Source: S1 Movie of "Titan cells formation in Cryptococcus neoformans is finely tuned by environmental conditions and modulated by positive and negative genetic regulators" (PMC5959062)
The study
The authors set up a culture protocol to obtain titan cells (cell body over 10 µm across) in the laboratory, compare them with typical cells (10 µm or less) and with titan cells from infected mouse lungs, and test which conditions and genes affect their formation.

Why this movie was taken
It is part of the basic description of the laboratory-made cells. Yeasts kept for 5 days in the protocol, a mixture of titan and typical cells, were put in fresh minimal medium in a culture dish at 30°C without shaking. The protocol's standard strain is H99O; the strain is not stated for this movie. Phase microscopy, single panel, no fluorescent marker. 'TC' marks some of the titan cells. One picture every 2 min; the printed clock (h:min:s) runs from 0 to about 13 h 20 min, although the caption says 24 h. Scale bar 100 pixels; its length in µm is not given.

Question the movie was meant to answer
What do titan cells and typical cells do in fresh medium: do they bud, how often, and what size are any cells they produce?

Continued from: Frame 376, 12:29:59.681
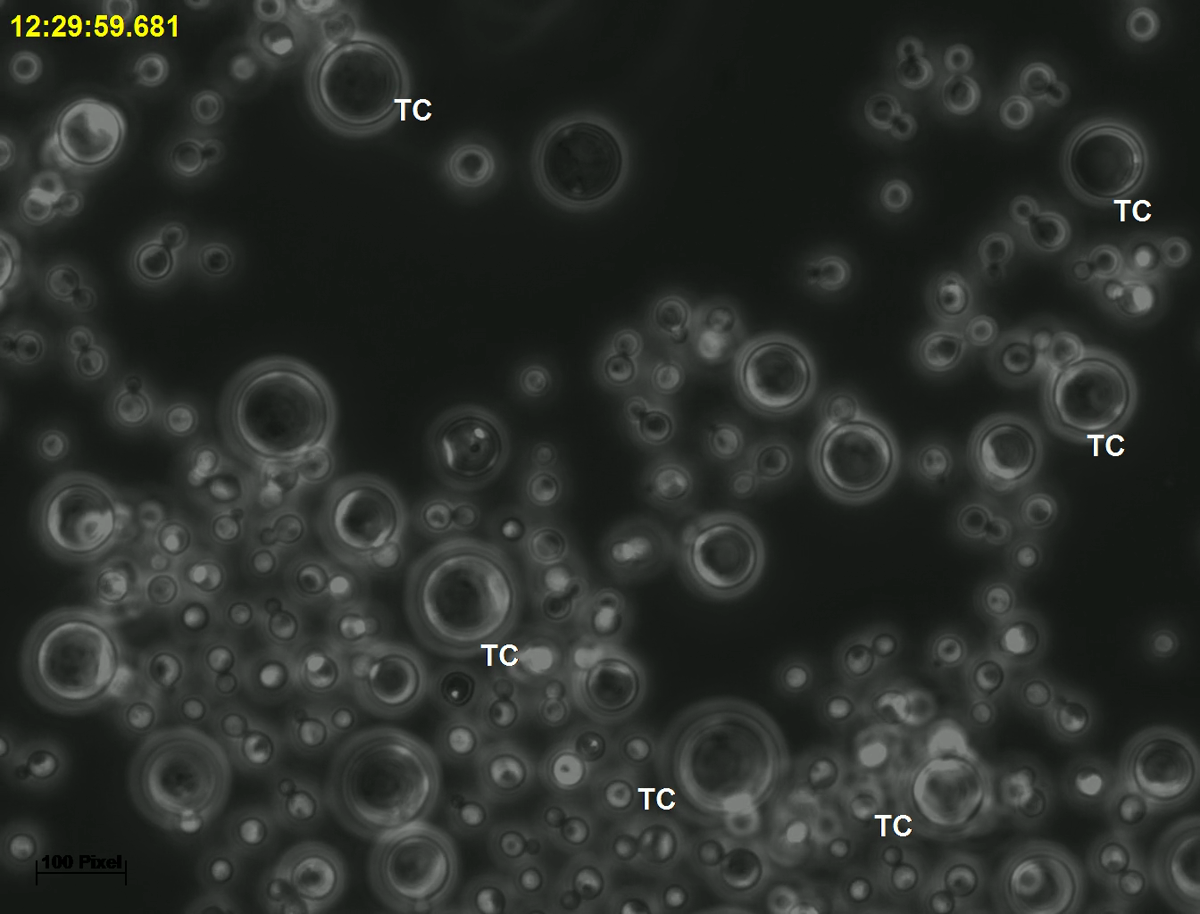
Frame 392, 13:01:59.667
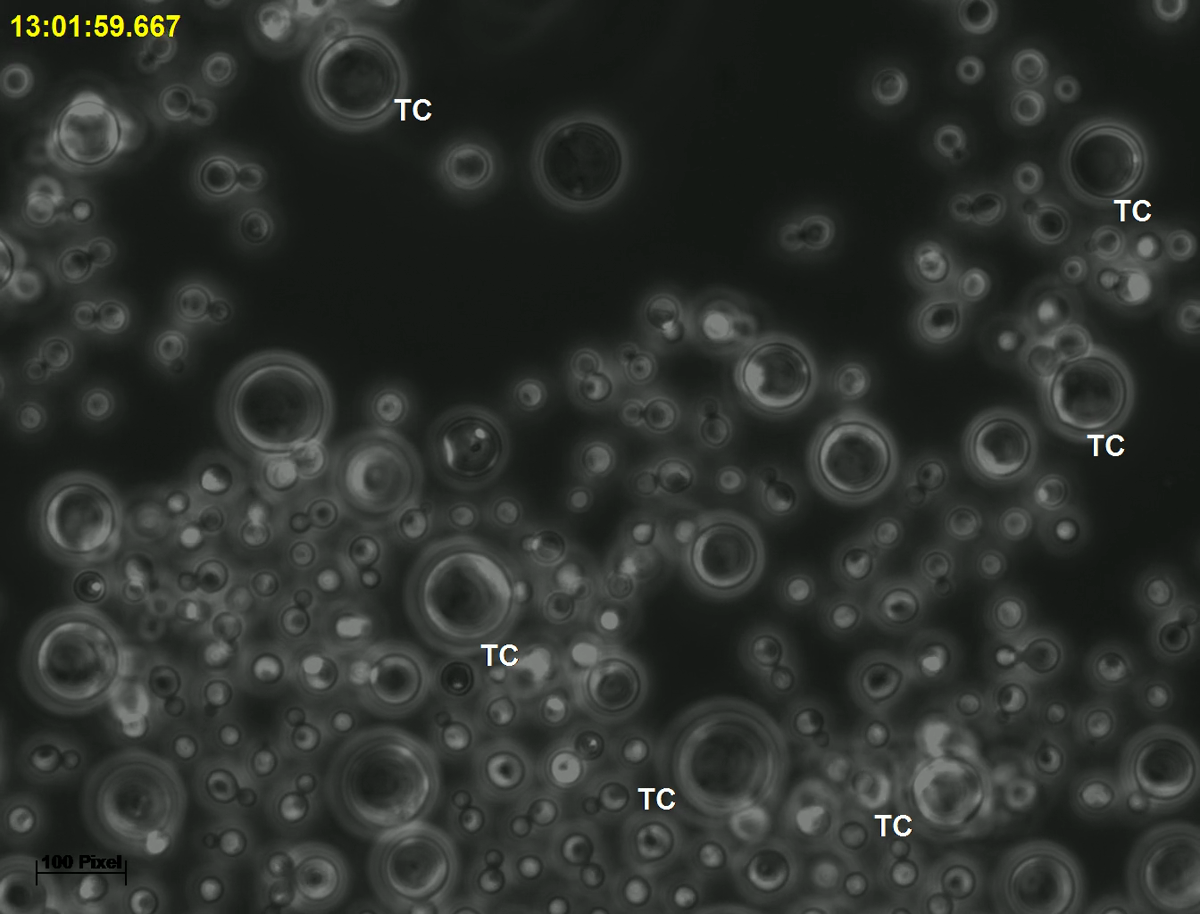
The late-starting large cell right of centre completes its second budding cycle. Its bud still presses against the wall at 12:46, a gap shows by about 12:52, and the daughter then sits farther out while the mother keeps its width. First seen near 12:00, this bud took about 50 min, somewhat less than the first, so even a cell that lingered over ten hours in lag can then divide quickly.

Titans keep the same rhythm. The central titan starts a fourth bud at about 12:48 and the uppermost, having released another daughter near 12:36, a sixth by about 12:52, each at its usual site. The upper-left mid-sized yeast shows a rounded body bulging from its top, probably another bud, partly hidden by the mother. At the right-hand titan, small bodies remain against the wall, possibly held there by capsule.

Small cells spread into the gap between the lower-right and right-hand titans, many as mother–bud pairs, from both division and drift. Crowding probably also displaces the mid-sized yeast beside the largest left-hand cell, which blurs as it leaves focus, so its bud can no longer be followed.

The upper-right titan and the few undivided unlabelled large cells remain without visible buds.

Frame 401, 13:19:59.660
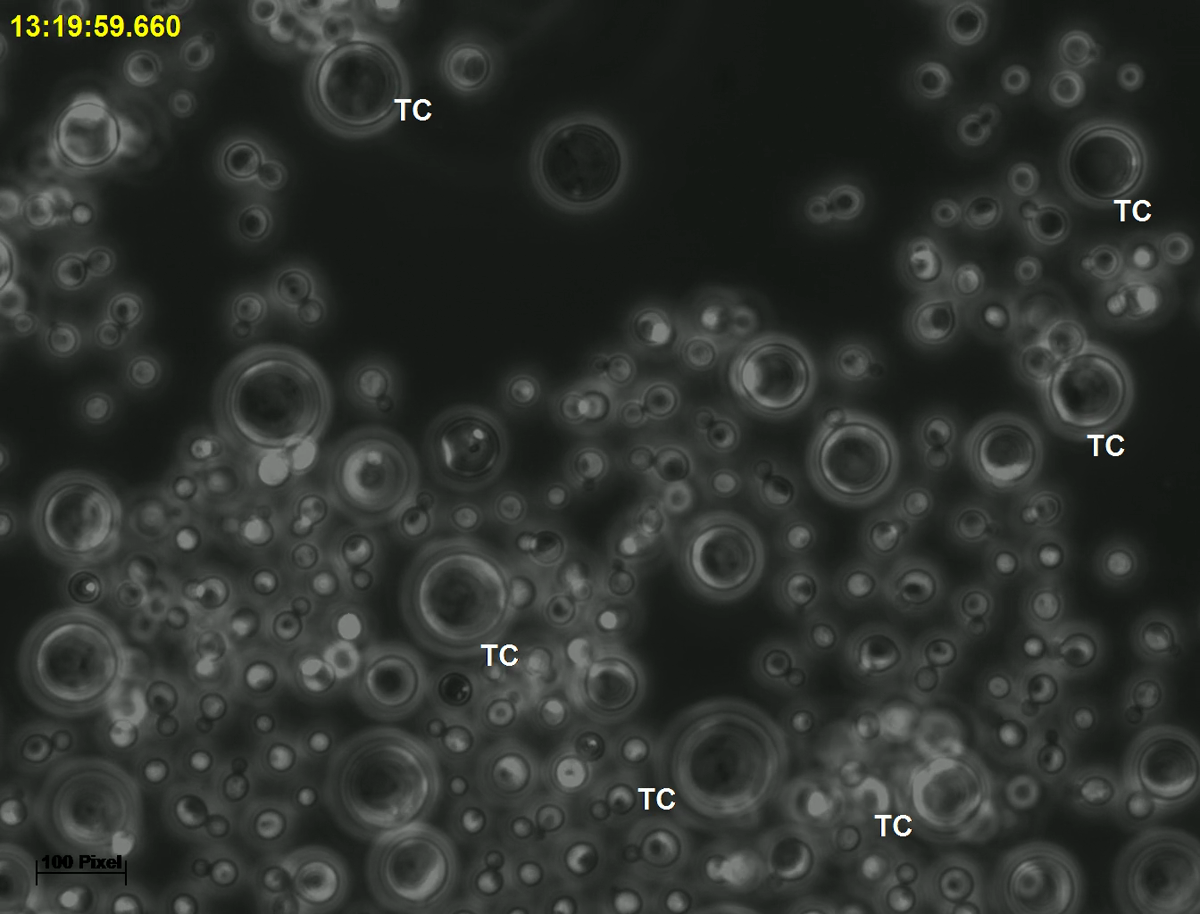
The late-starting large cell right of centre begins its third bud: a small body appears at its rim by about 13:08, at the site of the first two, and grows there while the mother keeps its width. This comes about 15 min after the last daughter parted and 68 min after the previous bud first showed, so the delay in leaving lag did not slow its later cycles. Its daughter just beyond also shows a small bud by about 13:10, again fitting rapid newborn division.

The largest titan releases its fourth daughter, which moves off from the recurrent bud site at its lower rim by about 13:10. The central titan's fourth bud swells. The mid-sized yeast beside the largest left-hand cell comes partly back into focus without a clear attached bud.

The upper-right titan, the faint large cell right of the uppermost titan, the shrunken cell above the central titan and the large member of the touching pair remain unbudded after more than 13 h. Thus five of six labelled titans resumed budding, with daughters far smaller than themselves, while small cells supplied most of the increase.

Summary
Yeasts leaving five days of titan-inducing culture began almost entirely unbudded. In fresh medium they stayed in lag, probably rebuilding ribosomes, wall precursors and cyclins; no cell body widened meanwhile. A small typical yeast budded first, at about 3 h 14 min. Labelled titans followed individually: the lower-right one by about 5 h 30 min, the uppermost at 7 h, the right-hand one at about 7 h 48 min, then the largest at 8 h 22 min and the central at about 8 h 55 min. One large unlabelled cell waited until about 10 h 50 min.

Once started, mothers cycled steadily. They hardly changed width (a few per cent at most), so growth went into the small bud. Daughters separated and budded themselves, some within 15 min and one only after more than 90 min, so small cells drove most of the rise in numbers, with drifting cells adding some. By 13 h 20 min small yeasts crowded the lower field, while one labelled titan and three unlabelled large cells had never visibly budded; one of the three had shrunk abruptly at about 7 h.

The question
Both titan and typical cells bud. Five of six labelled titans did so, and every daughter traced was far smaller than its mother, under half the diameter and only about 30% for the central titan; none was seen to reach titan size. In titans followed cycle by cycle a new bud appeared every 65 to 85 min, for example six on the uppermost titan and four each on the largest and central ones. The smaller mothers timed took about 55 to 110 min, so titans are not slower. Visible bud to separation took roughly 45 to 95 min overall. The frames at 6 h 40 min (lower-right titan's daughter), 10 h 24 min (central titan's second bud) and 13 h 20 min show this best.

The movie answers clearly that titans bud repeatedly and make small cells. It answers frequency for a handful of mothers, because crowding, drift and hidden buds limit the rest. Absolute sizes are unavailable without a calibrated scale, and the clock stops before 24 h.

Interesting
1. Lag, more than cycle pace, separates the cells. First buds on large mothers spread from about 5.5 to 11 h, yet the late starter then budded about every 70 min, like the early ones. Reserves or depth of arrest may set the exit time. Confidence is moderate, from few cells. Test: track isolated mothers in microfluidic chambers with a G1/S reporter.

2. Four large cells never budded, including the upper-right titan and the large member of the touching pair, beside dividing neighbours. One, above the central titan, developed granules at 6 h 52 min, lost about 12% of its diameter in 20 min and then stayed fixed, which looks like death. The others may be dead, damaged or deeply quiescent. The absence of visible buds is fairly certain; the cause is unknown. Test: add a viability dye and metabolic stain, then follow for days.

3. Titans rebud at the same site. Four successive buds on the largest titan, four on the central one and three on the late starter each rose from the same part of the wall, often within 2 to 20 min of the previous release, which suggests that polarity landmarks persist in very large cells. Confidence is good for the site, low for the mechanism, which nothing here reports. Test: stain bud scars with a chitin dye and image a tagged septin or Cdc42 in three dimensions.

